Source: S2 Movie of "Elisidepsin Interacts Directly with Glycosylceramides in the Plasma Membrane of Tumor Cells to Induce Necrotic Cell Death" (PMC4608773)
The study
The authors examine how elisidepsin, a synthetic cyclodepsipeptide antitumour compound, acts on cultured tumour cells, and whether membrane lipids called glycosylceramides matter for its action.

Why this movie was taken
It compares two live mouse melanoma lines exposed to 20 µM elisidepsin. GM95 (top row) is a mutant derived from B16 cells that lacks ceramide glucosyltransferase (UGCG) activity and so does not make glycosylceramides. GM95-UGCG (bottom row) is GM95 transfected with GFP-tagged human UGCG. Left panels are phase contrast, showing cell shape; right panels are fluorescence, showing propidium iodide (red). This dye is in the medium; it is kept out by an intact plasma membrane and stains nuclei if it gets into a cell. The printed clock runs from 00:00 to 05:00 (minutes:seconds, consistent with the stated 5 min exposure) over 31 frames, so about 10 s apart. No scale bar is given.

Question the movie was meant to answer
Do cell shape and propidium iodide signal change during exposure to the compound, and do the two lines differ in whether, when or how this happens?

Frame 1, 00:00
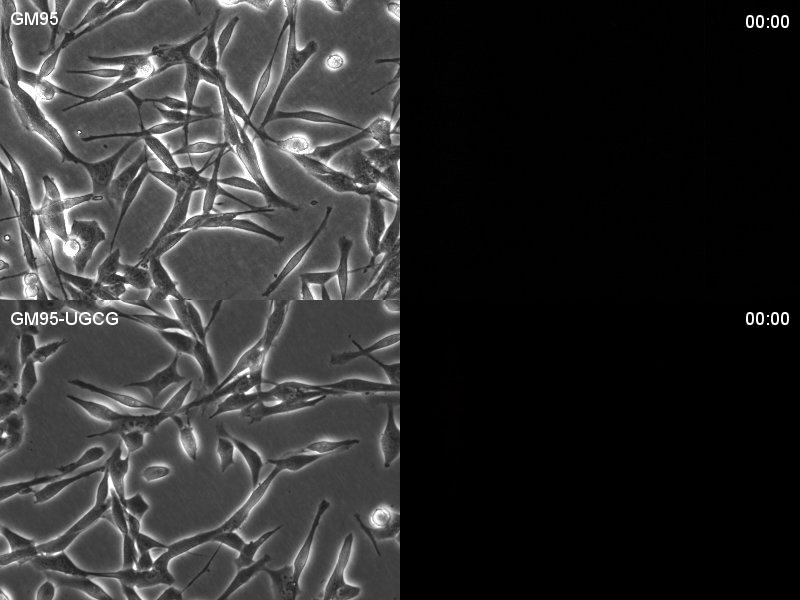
These two mouse melanoma lines differ mainly in one step of lipid synthesis. UGCG normally adds glucose to ceramide at the Golgi, and the product, glucosylceramide, is carried to the plasma membrane or built into larger glycosphingolipids, which sit mostly in the outer leaflet. GM95 cells lack this activity; GM95-UGCG cells have it restored by the transfected enzyme. Elisidepsin is an amphipathic cyclic peptide, so it could plausibly act on the bilayer itself, and the experiment asks whether glycosylceramides influence that action. Propidium iodide tests the barrier: it is charged, stays outside an intact membrane, and brightens strongly on binding nucleic acid.

At the start, both lines look healthy and well attached. Most cells are thin, elongated spindles with long processes, a shape that requires adhesion, a working cytoskeleton and controlled cell volume. A few rounded, phase-bright cells, more of them in GM95, are probably dividing or loosely attached. No nuclei are visibly stained in either line, and even the rounded cells exclude the dye, so their membranes are evidently still sealed. The lines therefore begin with similar shape and barrier function, despite their different lipids, and each serves as its own baseline for the coming five minutes.

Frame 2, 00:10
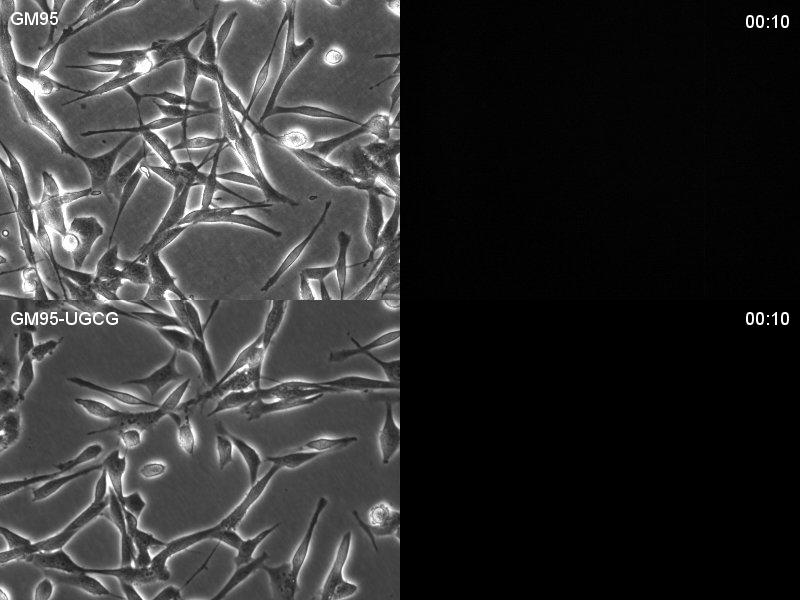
Most cells in both lines still hold their shape and barrier ten seconds on. The spindles keep their long processes, apart from a small shift shared by the whole field, and no nucleus takes up propidium iodide. Adhesion, the cytoskeleton and the membrane seal are therefore largely intact.

The possible exceptions are in GM95-UGCG. One small, angular cell beside a cluster now looks rounder and brighter at its rim, and a neighbouring spindle seems to have pulled in one end. In phase contrast, a brighter rim usually means a thicker cell, so these cells may be losing attachment, contracting or starting to swell. If the compound is already acting on the bilayer, ion and water entry could begin before enough dye reaches the nucleus to be seen. That remains a guess, since two cells could also change independently of the drug.

GM95 shows no comparable rounding; a small bright body beside one spindle could be a bleb or drifting material.

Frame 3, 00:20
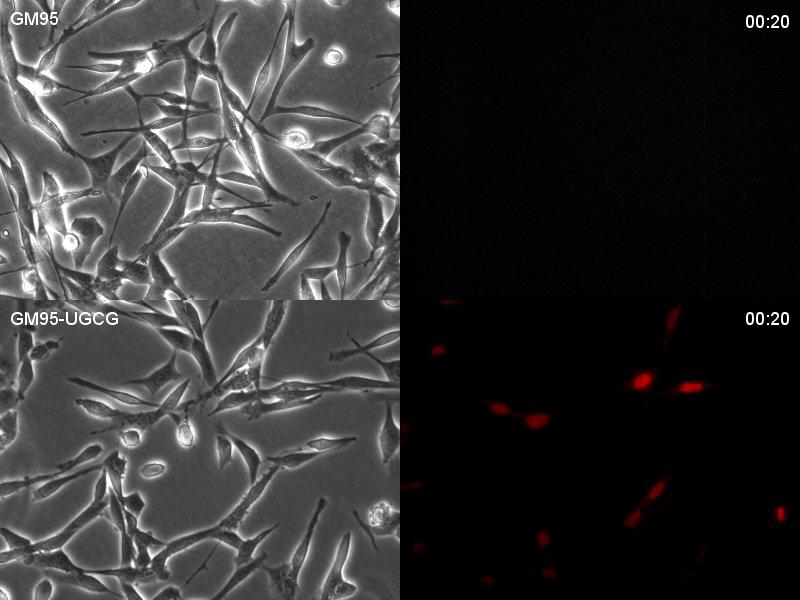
The plasma membranes of a subset of GM95-UGCG cells have lost their barrier within about ten seconds: propidium iodide now clearly marks about sixteen nuclei in this line and none in GM95. Faint signal also runs along some processes, probably dye bound to cytoplasmic RNA. Such speed is hard to reconcile with an apoptotic programme and fits direct membrane damage, with openings large enough for the dye. The difference between lines suggests glycosylceramides promote this action.

The leaky spindles remain elongated and attached, though several look grainier with small bumps along their edges, so permeabilization precedes any collapse of shape. The two early shape changes had different outcomes. The spindle that had drawn in one end now leaks, so its retraction may have been an early response, whereas the angular cell that rounded up still excludes dye. Rounding alone was therefore not a reliable sign of leakage. One rounded cell, now lumpier, contains a narrow stained bar, probably chromosomes aligned at metaphase. Many neighbours remain unstained, perhaps because they carry less glycosylceramide or respond later.

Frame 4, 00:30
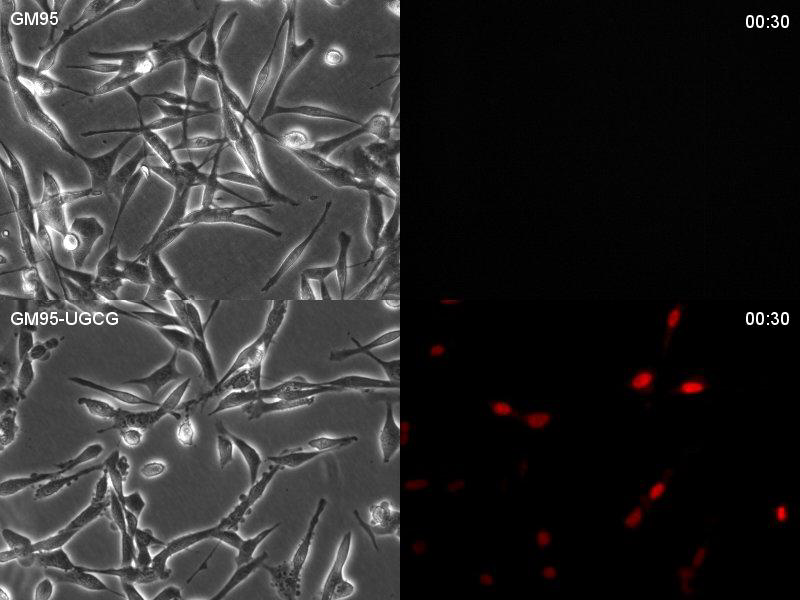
The leaky GM95-UGCG cells are now blebbing: round protrusions line the edges of several spindles whose nuclei hold propidium iodide, where only small bumps showed ten seconds ago. Blebs form when plasma membrane lifts off the actin cortex under internal pressure. Here the likely cause is ions and water entering through the damaged bilayer while large proteins stay trapped and draw in more water; calcium entry could also weaken the cortex. The spindles keep their length and attachments, so swelling is so far mostly local.

Several nuclei have brightened, suggesting that dye is still entering, though slow binding to nucleic acid could contribute. A few more cells have begun to leak, including one faintly stained before, and some of these already bleb, so the interval from leakage to blebbing can be very short. Smooth, unstained neighbours persist, showing that the response is staggered. GM95 cells neither bleb nor take up dye, strengthening the link to UGCG.

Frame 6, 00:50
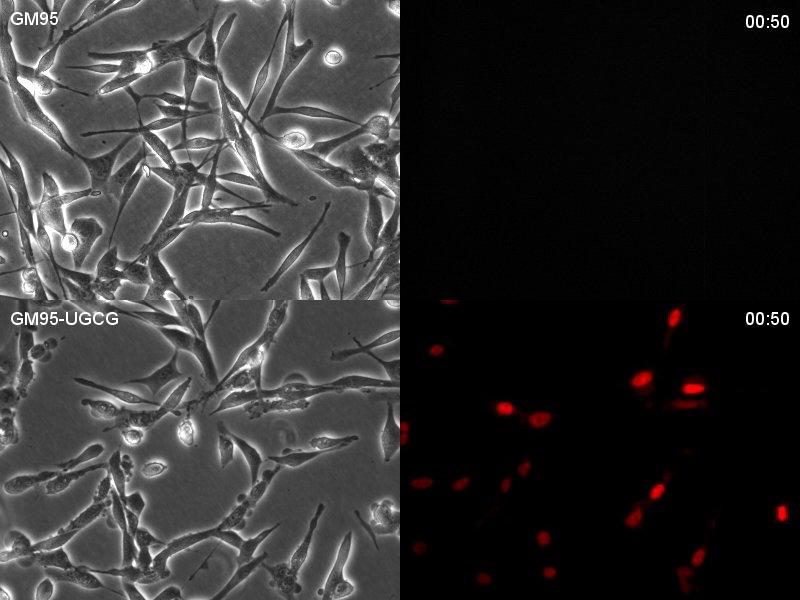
The damage in GM95-UGCG is moving from local blebbing toward swelling of whole cells. Several leaky spindles beside the cluster of processes have become shorter, plumper and blunt-ended, and some small blebs have given way to fewer, larger ones, including a broad, pale dome on a spindle with a brightly stained nucleus. Continued water entry probably inflates these cells while the weakened actin cortex fails to restrain the membrane; blebs may also be merging. Most damaged cells still remain attached.

Propidium iodide uptake is uneven. A few nuclei that were faint or unstained now stand out, and a new elongated signal appears in a spindle with a ragged edge, so cells are still being recruited, though more slowly than in the first burst. Other nuclei have barely brightened, perhaps because dye entry or binding differs between cells. Smooth, unstained neighbours persist, consistent with uneven glycosylceramide levels, which this movie does not measure.

GM95 cells still keep their shape and exclude dye.

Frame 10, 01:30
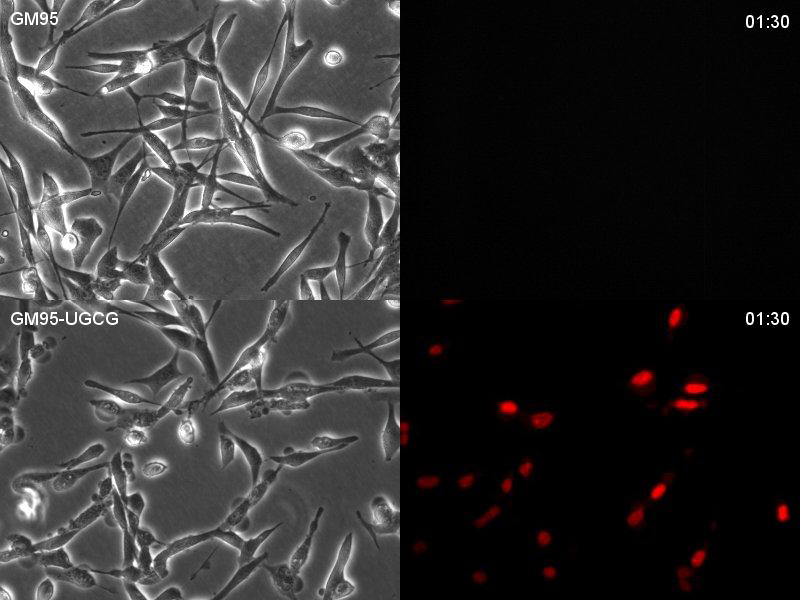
The GM95-UGCG response has passed from rapid recruitment to slow progression in cells already damaged. Over these forty seconds, clear new nuclear staining appears mainly in one long, diagonal spindle. That cell was already bumpy along its edges before propidium iodide marked its nucleus, so leakage need not be detectable before blebbing. Its first lesions may have passed ions and water faster than dye, or too little dye had reached the nucleus to show. The ragged spindle that was weakly stained now has a bright nucleus, so dye is still accumulating and any repair has not restored its barrier.

Existing blebs are slowly enlarging, most clearly the pale dome beside the cluster, consistent with continued water entry under a membrane no longer held by the cortex. Most damaged spindles stay attached. The star-shaped cell and its smooth neighbours still exclude dye, as do several small rounded cells, implying real differences in susceptibility or timing.

GM95 remains unchanged and unstained at 01:30, making a brief delay an increasingly poor explanation for its resistance.

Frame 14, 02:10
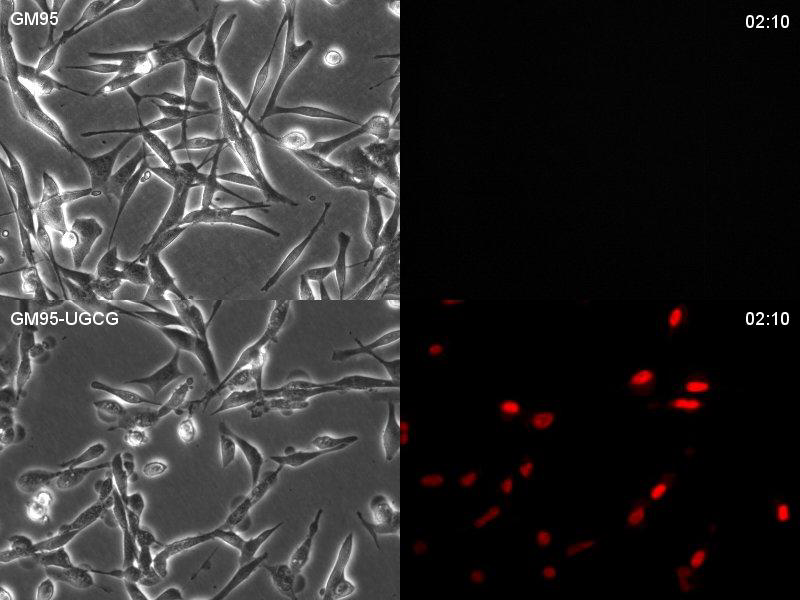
One more GM95-UGCG cell loses its barrier during these forty seconds, while cells already damaged go on swelling. The new one is the long, slightly curved spindle leading to the branched junction: propidium iodide first appears faintly in its narrow nucleus at 01:50 and is clearer by 02:10. This cell keeps a smooth outline and its attachments, unlike the diagonal spindle that blebbed before staining. Leakage and blebbing therefore need not occur in a fixed order, probably because dye passage, water entry and cortex strength differ between cells. Its late, slow staining suggests that fewer or smaller lesions formed, or that they took longer to build up.

Most stained nuclei hold nearly steady, probably as dye entry and binding approach balance, but the blebs do not. The dome on the end-to-end pair of leaky spindles stands about a fifth taller than at 01:30, and the leaky spindle near the edge of the field draws in its free end and becomes plumper. Water entry and loss of cortical support therefore outlast the rise in nuclear dye. The star-shaped cell still excludes dye, and GM95 remains unstained and unblebbed.

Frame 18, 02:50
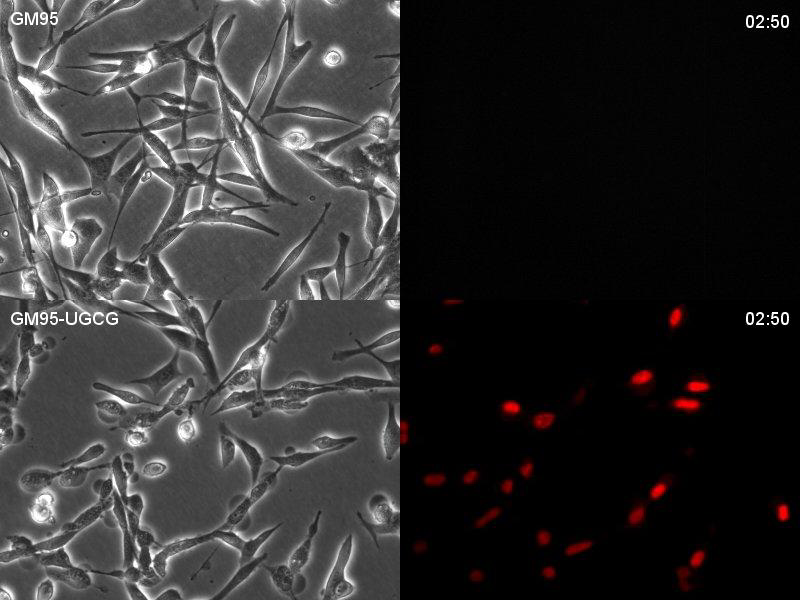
Membrane failure in GM95-UGCG has slowed to occasional late cells, and one more now crosses the threshold. A short spindle beside the star-shaped cell shows faint propidium iodide in its nucleus at about 02:40, slightly clearer by 02:50. It already had a knobbed end and uneven edges at 02:10, so, like the diagonal spindle, it was deformed before dye became detectable. Its lesions probably passed ions and water well before enough dye collected on its DNA.

The curved spindle that began leaking last has a distinctly brighter nucleus but keeps a nearly smooth outline and its attachments. Its barrier has therefore not resealed, yet its cortex still largely holds the membrane, perhaps because swelling is modest.

Cells damaged earlier keep nearly steady nuclear signal while their large blebs continue to widen slowly, so water is still entering them. The leaky spindle near the edge of the field goes on pulling in its free end. The star-shaped cell still excludes dye beside its newly leaky neighbour, so susceptibility varies between adjacent cells. GM95 remains unchanged and unstained.

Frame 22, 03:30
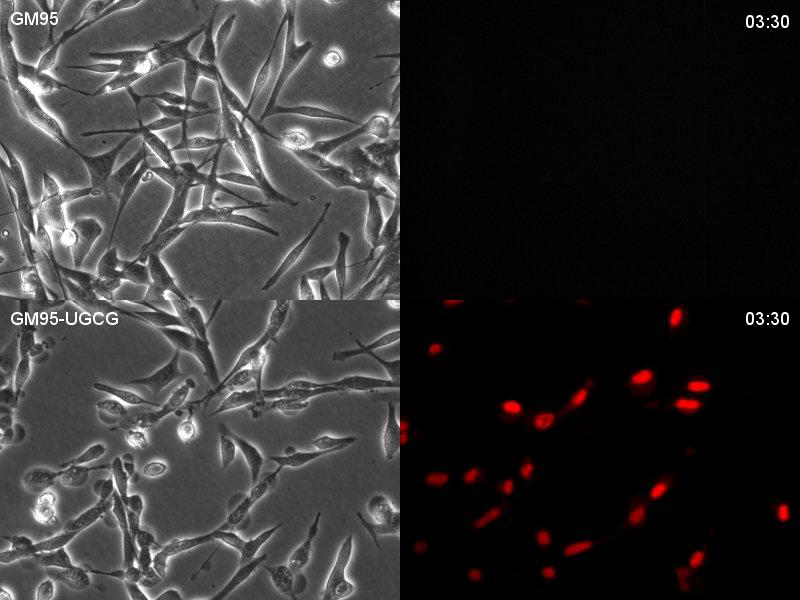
The newest leaky GM95-UGCG cell, the short spindle beside the star-shaped cell, has now clearly lost its barrier. Its nucleus goes from barely detectable propidium iodide at 02:50 to brighter than many nuclei stained much earlier, rising steadily over forty seconds. Weaker signal spreads through its cytoplasm into the knobbed end, probably dye bound to RNA. Late onset therefore need not mean weak damage. Lesions may build up slowly or admit only small ions at first, then let dye through quickly once they become large or numerous enough. Several older, dimmer nuclei also step up together, but that shared jump is probably a compression effect rather than new dye entry.

The curved spindle, smooth when its nucleus first stained, now raises a low bleb over that nucleus. Its cortex has begun to give way well over a minute after dye appeared, so leakage and cortical failure are separate steps. Large blebs on cells damaged earlier are still expanding. Faint dye at the cut edge of the field, in the bundle of spindles near the star-shaped cell, may mark one or two late leakers, though they lie mostly out of view. The star-shaped cell still excludes dye, and GM95 remains intact at 03:30, consistent with resistance in cells lacking glycosylceramides.

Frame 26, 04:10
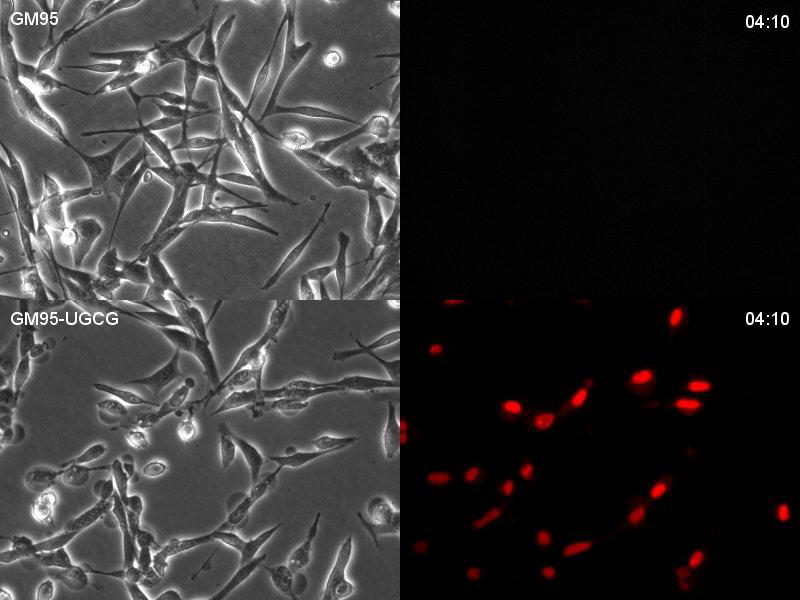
The GM95-UGCG population has nearly stopped recruiting leaky cells: I see no clear new one over these forty seconds, and most stained nuclei hold steady. Swelling continues, however. The bleb over the curved spindle's nucleus is now a distinct dome, and the large dome on the end-to-end pair of spindles is again taller, growing at much the same slow rate as before. Dye on DNA can reach balance while trapped macromolecules still draw in water, so the two readouts need not stop together.

The short spindle beside the star-shaped cell is also still changing. Its knobbed end looks rounder, and faint propidium iodide is a little more distinct there, consistent with dye binding RNA in a swollen, bleb-like end. Its nucleus brightens only modestly after its earlier steep rise, although the brightest nuclei may be saturating the display.

Stable staining does not mean repair, because DNA-bound dye would remain even if the membrane resealed. Blebs that keep growing argue that these cells have not restored control of their volume, and that no new cortex has pulled the membrane back. The star-shaped cell and several neighbours still exclude dye, though small ion leaks could go undetected. GM95 remains smooth and unstained.

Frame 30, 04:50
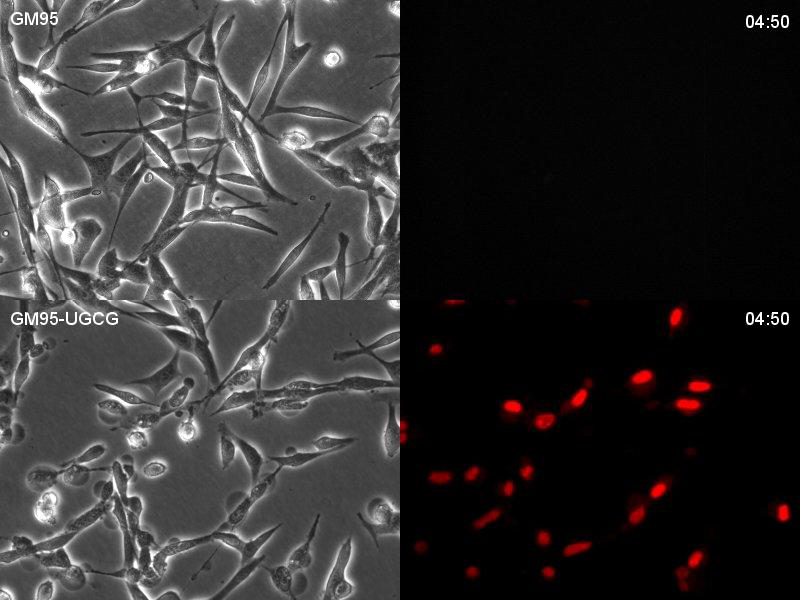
Nuclear propidium iodide in GM95-UGCG stays on its plateau, with no clear new leaky cell in these forty seconds, but damaged cells are still slowly losing their shape. The dome on the end-to-end pair of spindles is again slightly taller, the curved spindle keeps its new bleb, and the leaky spindle near the edge of the field has shortened further into a plump body. Dye binding is thus close to balance while water entry and cell retraction are not. The pale dome beside the cluster has nearly stopped expanding outward and carries only very faint dye, far weaker than the nucleus next to it. That fits a swollen bleb of dilute cytoplasm with little RNA to bind the dye, although the signal is near the detection limit.

One small, steady spot of dye lies in a round bleb on the edge of an otherwise smooth spindle whose nucleus is not clearly stained. The bleb may belong to that cell or to a thin process lying along it, so damage may be confined to a small part of a cell. The star-shaped cell still excludes dye.

GM95 cells remain smooth and unstained almost to the end of exposure. The contrast supports UGCG activity, probably through glycosylceramides, as a promoter of rapid membrane damage; the movie cannot show whether these lipids bind the compound directly or alter the membrane it enters.

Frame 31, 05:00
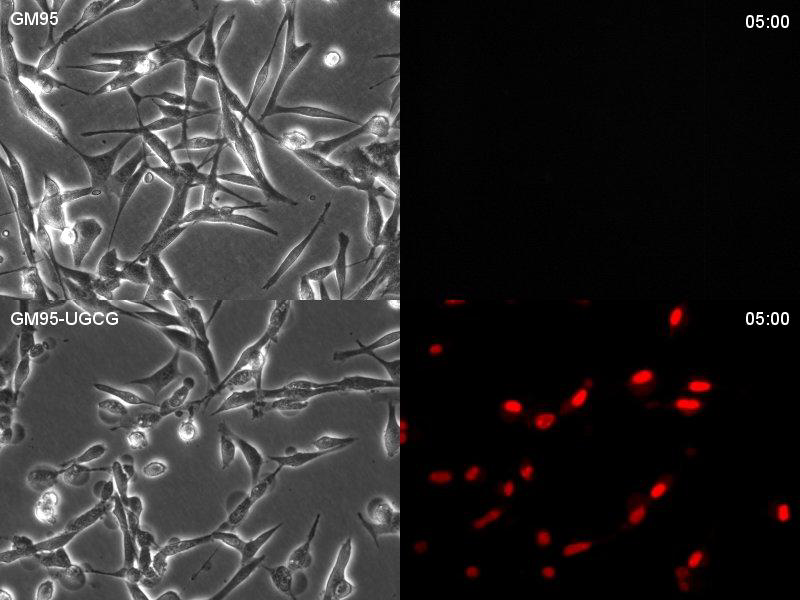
Neither line changes visibly in the last ten seconds. The five-minute exposure ends with nuclear propidium iodide in GM95-UGCG on a plateau, but not with swelling finished: the large dome on the end-to-end pair of spindles is about 80% taller than at 01:30, and no bleb has clearly been pulled back into a restored cell shape. Most susceptible cells have evidently already failed. The star-shaped cell and other smooth neighbours still exclude dye, perhaps because their membranes hold less glycosylceramide or bind less compound, though neither is measured here.

GM95 finishes with its spindles intact and its nuclei unstained. Both lines began with sealed membranes, but only the line with restored UGCG leaked. About 22 of its roughly 26 stained nuclei in view were already marked by 00:30, and blebbing and swelling followed in most. That speed favours direct membrane permeabilization over a slow death programme, as reported for this compound in human tumour cells, which also swelled and blebbed within minutes [PMC3083409]. The movie shows no untreated GM95-UGCG cells, so it cannot by itself exclude some general fragility of that line, nor does it show whether GM95 would resist longer exposure.

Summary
UGCG makes glucosylceramide, the precursor of glycosphingolipids concentrated in the plasma membrane's outer leaflet. GM95 lacks this activity; GM95-UGCG has it restored. At 00:00 both lines are attached spindles that exclude propidium iodide. By 00:20 about sixteen GM95-UGCG nuclei hold dye, and by 00:30 about 22 of the roughly 26 that will stain in view, with leaky spindles blebbing. The compound probably permeabilizes the bilayer directly: ions and water enter, trapped macromolecules draw in more water, and membrane lifts off a weakened actin cortex. From 00:50 small blebs give way to large domes and some spindles become shorter and plumper. Recruitment then slows to occasional cells, including a curved spindle from 01:50 and a short spindle from about 02:40 that is strongly stained by 03:30. From about 04:10 nuclear dye plateaus, but swelling does not: some domes grow slowly to the end, one by about 80% in height between 01:30 and 05:00. Some neighbours never stain. GM95 keeps its shape and barrier throughout.

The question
Yes, for these two lines over five minutes: GM95-UGCG cells take up propidium iodide and change shape, while GM95 cells do neither. Both are unstained at 00:00; dye entry appears by 00:20, blebbing is clear at 00:30, and the difference persists at 02:10, 03:30 and 05:00. The response is staggered and incomplete. The movie answers the descriptive question clearly but the lipid mechanism only partly. It supports glycosylceramides as promoters of rapid membrane damage, but shows neither lipid levels nor compound binding. Other work has proposed 2-hydroxylated sphingolipids as the binding site [PMC3877891], which this movie does not test. It includes no untreated or vector-transfected controls, one field per line, and no exposure beyond five minutes.

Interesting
Adjacent GM95-UGCG cells differ sharply: the star-shaped cell excludes dye to 05:00 beside a short spindle that leaks. This could reflect uneven UGCG expression or membrane repair. The difference is clear, its cause unknown. Compare each cell's GFP and surface glucosylceramide with its leakage time.

Leakage and deformation lack a fixed order. The diagonal spindle is bumpy from 00:30, before dye is detectable, whereas the curved spindle stains by 02:10 while smooth and blebs only at about 03:30. Lesions might initially pass ions but not dye, or cortex strength might vary. I am moderately sure of the order, since faint dye could be missed. Image calcium with dyes of several sizes, and test osmotic protectants.

Some blebs keep enlarging after nuclear dye levels off, and the pale dome beside the cluster has very little dye. Continued water entry, failed cortex reassembly and dilute, RNA-poor contents could explain this. The growth is fairly certain, the explanation speculative. Image actin, myosin and RNA, and wash out the compound.

